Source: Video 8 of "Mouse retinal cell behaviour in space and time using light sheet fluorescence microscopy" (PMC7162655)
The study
The authors develop light-sheet fluorescence microscopy for imaging the mouse eye, fixed and live, in normal development and in eye disease models, and compare it with confocal imaging of flat-mounted retinas.

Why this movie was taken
It is one of three example tracks testing live imaging inside cells. Retinas from Lifeact-EGFP mouse pups (postnatal day 4/5) were dissected, cut into quarters, mounted uncleared in low-melting agarose and filmed ex vivo at 37 °C. Lifeact-EGFP labels filamentous actin, shown in grey (brighter means more signal). The authors were following actin-rich bundles within endothelial cell bodies at the sprouting front of the growing vessels. This is a small single-panel crop. The white circle appears to mark the bundle being followed, and the white line its path so far, from manual tracking in Fiji/ImageJ. Imaging was at one frame per minute; the caption gives 30 min for this movie. Many file frames are repeats. No clock or scale bar is visible in the frames supplied.

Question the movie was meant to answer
Can a single actin-rich bundle be followed over time in the living retina, and how does its position change, if at all?

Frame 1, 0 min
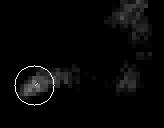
At postnatal day 4 to 5, endothelial cells at the sprouting front are extending the mouse retina's first vessel network outward over a template of astrocytes. From other work, VEGF guides tip cells at this edge, which send out filopodia and pull themselves forward while stalk cells follow and proliferate. Both depend on filamentous actin: polymerisation pushes the membrane out, and myosin-bound bundles contract, anchor adhesions and brace junctions. Lifeact-EGFP binds these filaments reversibly, so its brightness reports local F-actin density rather than the cell as a whole.

Here the tracked endothelial actin forms a compact, slightly elongated mass, the densest in the field, with a fainter actin patch beside it that may belong to the same cell. Separate, dimmer accumulations lie further off, and the dark space between them probably holds cytoplasm or tissue with too little F-actin to register. No cell outline, nucleus or filopodium can be resolved, so which cell owns each patch is uncertain. The track is only a short dash, so there is almost no recorded displacement yet. The test is whether this bundle persists and moves; the neighbouring patches can help separate intracellular movement from drift of the whole explant.

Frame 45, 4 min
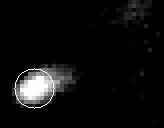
The tracked bundle appears to be gaining F-actin while staying almost in place. Its Lifeact-EGFP signal climbs at every step, first at the core and then across most of the mass until the display saturates, so later gains there cannot be judged. Its centre shifts by much less than its own width. The fainter neighbouring patch brightens too and becomes continuous with it, which supports the earlier suggestion that both belong to one cell.

Minutes are enough for actin to assemble: probably formins or Arp2/3 add filaments, or myosin II draws existing ones into a denser bundle. The broadening of the bright region does not look like simple compaction of a fixed amount of actin.

Meanwhile, the distant patches fade, the nearer one almost completely. This could be local disassembly, but opposite changes across the field would also arise if the explant tilted or shifted through the light sheet, so actin assembly is not proven. The fading also weakens these patches as references for drift.

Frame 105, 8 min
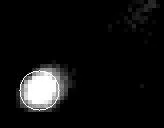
The endothelial actin bundle is becoming rounder and probably still gaining F-actin, while the fainter actin beside it draws in. The saturated Lifeact-EGFP core widens most clearly by 5 min, then fills out from an oblong into a nearly round mass. From 5 to 8 min the neighbouring actin shortens from a side arm to a narrow rim, so some redistribution into the bundle now looks plausible alongside new assembly. Myosin II could be reeling in connected filaments, but the arm's outer end could equally be disassembling or leaving the light sheet; saturation hides whether the bundle gained what the arm lost.

The bundle creeps toward the side the arm occupied, by a small fraction of its width. Its far edge follows, so this is not only one-sided growth. The distant actin flickers, dimming at 6 min and partly returning, and is too weak to rule out explant drift over so short a distance.

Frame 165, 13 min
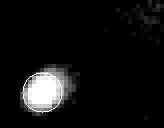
The actin bundle has stopped enlarging and now holds a steady size, so assembly and loss of F-actin are probably close to balance. Its saturated Lifeact-EGFP core keeps nearly the same width from 8 to 13 min, though further gains inside it would be hidden. A stable bundle need not be static: in stress fibres, actin is replaced over minutes and is also carried along by myosin-driven flow (PMC9639824).

The fainter actin rim no longer draws in. From 11 min it spreads slightly outward again, which weakens the earlier idea that the bundle is steadily reeling it in; a fluctuating cortex or a small focal change fits as well.

The bundle creeps on toward the rim's side, by about a tenth of its core's width, and the rim goes with it. The distant actin may shift similarly, but it flickers too much to separate transport within the cell from movement of the cell or explant.

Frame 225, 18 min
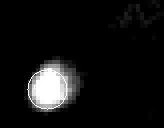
The actin bundle is now moving as a unit. From 13 to 18 min it advances by roughly a fifth of its core's width, creeping until 17 min and then taking its largest single step so far between 17 and 18 min. Its trailing side clears while the fainter rim stays ahead and advances too, so the bundle is not sliding into the rim or consuming it, which further weakens the idea of reeling in.

That last step also turns the path, from sideways past the rim toward the rim itself. The saturated core narrows at 17 min and looks longer at 18 min, but only by about one recorded pixel, while the outline of the whole mass becomes rounder. The bundle is therefore shifting bodily more clearly than it is stretching, and no particular myosin pull or filament loss needs to be invoked for its shape.

The distant actin is now so weak that its pattern changes between images by more than the bundle moves. It cannot say whether the bundle travels within its cell, the cell moves, or the whole explant drifts.

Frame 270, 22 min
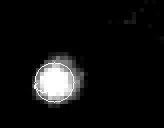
The actin bundle has sped up and keeps moving as one body on its new heading. Between 18 and 22 min its centre shifts by about a third of its core's width, at roughly twice the pace of the previous interval, and the path bends toward the distant actin. The trailing flank clears as the leading edge and fainter rim advance, so core and rim behave as one connected structure, perhaps carried by cortical flow or by the whole cell.

The speed-up starts while the bundle still holds nearly all of its F-actin signal. The saturated core trims slightly and is compact and nearly round by 22 min, without splitting. Its small changes of outline along the way are too close to the recording's resolution to be read as contraction or filament turnover. Release from an adhesion, stronger cortical flow or faster movement of the cell or explant could each give a quicker advance without a change in actin content.

The distant actin is now a few flickering specks whose pattern changes each minute, so it still cannot separate these possibilities.

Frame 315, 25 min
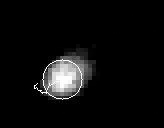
The actin bundle is now losing F-actin signal while keeping its faster pace, so the balance inferred at 13 min no longer holds. Its saturated Lifeact-EGFP core shrinks by about a quarter by 23 min, breaks into uneven density at 24 min and is a small central remnant by 25 min. Cofilin-driven severing or loss of crosslinks could thin it within minutes. Gradual bleaching fits poorly with so abrupt a drop, but the distant actin also disappears, so movement out of the light sheet remains a strong alternative.

The bundle's centre travels about a third of the earlier core width along its new heading, about as far as in the previous interval, but mostly in one step between 24 and 25 min. Its trailing flank clears while the fainter rim stays ahead and reaches further out, without dimming as obviously as the core. Actin may therefore be loosening and spreading forward, perhaps as tension relaxes, though a moving or tilting cell could look similar. With no distant reference left, drift cannot be separated from transport within the cell.

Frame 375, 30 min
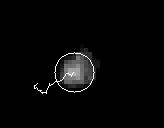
The actin bundle is losing most of its visible F-actin but is still one trackable structure. Its Lifeact-EGFP core dims and turns patchy by 28 min, draws into a smaller mass with a bright centre at 29 min, then drops sharply by 30 min; the summed signal falls by about 60% over the interval. With saturation nearly gone, this loss can be read directly. Net disassembly, perhaps by cofilin severing as crosslinks or tension fail, fits the shrinkage; the abrupt last step and simultaneous fading around it fit departure from the light sheet equally well. The rim fades too, so my suggestion at 25 min that actin was spreading forward into it now looks unlikely.

The bundle takes its largest step by 27 min, almost pauses, then zigzags forward in two more steps that together carry it about as far again, though tracking a shrinking mass makes these small turns uncertain. Since the first image its net displacement is a little under one full bundle width, or about one and a half core widths, with clear changes in heading. A single bundle can therefore be followed, but intracellular transport, cell movement and explant drift remain unseparated.

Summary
Endothelial cells at the sprouting front extend retinal vessels by assembling, contracting and dismantling F-actin, which Lifeact-EGFP reports. At 0 min the tracked bundle was a modest, elongated mass with a fainter arm beside it. By 4 min its signal had risen to saturation, and by 8 min it was rounder with the arm shortened to a rim. Its core then held nearly the same size to about 20 min, consistent with balanced filament assembly and loss, while it crept slowly until 17 min. At 17 to 18 min its path turned, and it then moved about three times faster as one cohesive body. From 23 min its bright core broke down, and by 30 min a small, dim mass remained. The recording continues for four more images: the bundle makes its largest single step, over half a core width, travels on along the same heading, and ends as a barely visible remnant. Formins, Arp2/3, myosin II and cofilin probably drive such changes, but none was imaged. Distant actin faded too, so part of the rise and fall may be the cell moving through the light sheet.

The file holds 30 distinct images. At the stated one per minute, the times used here run about a fifth too long, so the image at 30 min is the 26th of 30.

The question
The movie answers the question partly. It clearly shows that one actin-rich bundle can be followed through all 30 images: it never visibly splits, although the last image leaves little signal to track. Its position does change. The path makes a slight early reversal, creeps until 17 min, turns, then covers most of its distance. Net displacement is about one and a half core widths (core as at 8 min) by 30 min, and nearly two and a half by the last image, or about one and a third full widths including the dim margin. The movie does not show what moved it: without a cell outline or lasting reference, transport within the cell, cell movement and explant drift remain unseparated. In the paper's 40 min companion track, a neighbouring actin strand travels in the same general direction as the bundle, so shared movement is a real possibility in this preparation.

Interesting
First, the bundle's F-actin signal rose within minutes, plateaued and collapsed. This could be one slow actomyosin pulse or a transient contractile structure. It outlasted the F-actin-rich junctional lamellipodia of zebrafish endothelium, whose median duration is 6 min (PMC6119192). Confidence is low, because focal drift could mimic it; in the 40 min companion track, surrounding actin also faded while its bundle stayed saturated, so distant fading alone does not prove that a bundle left the sheet. Fast z-stacks with a second, cell-filling marker would test this; formin or ROCK inhibitors could then probe the mechanism.

Second, the bundle's net advance was three to four times faster from 18 to 30 min than before, and faster still afterwards. The speed-up began before the signal clearly fell, so loss of F-actin is unlikely to have started it. Loosened anchorage might free it to move. Confidence is moderate for the speed-up and low for the cause. Imaging vinculin and myosin II alongside Lifeact, with fiducial beads in the explant, would separate release from drift.

Third, the fainter rim stayed on the same side while it could be seen, and after about 17 min the bundle's heading turned toward that side. In zebrafish vessels, F-actin-rich junctional lamellipodia emerge in the direction of endothelial movement (PMC6119192). The rim might likewise mark a polarised cortex that predicts heading. Confidence is low from one track. Many bundles should be tracked with a membrane marker, comparing rim direction with later movement and sprout direction.

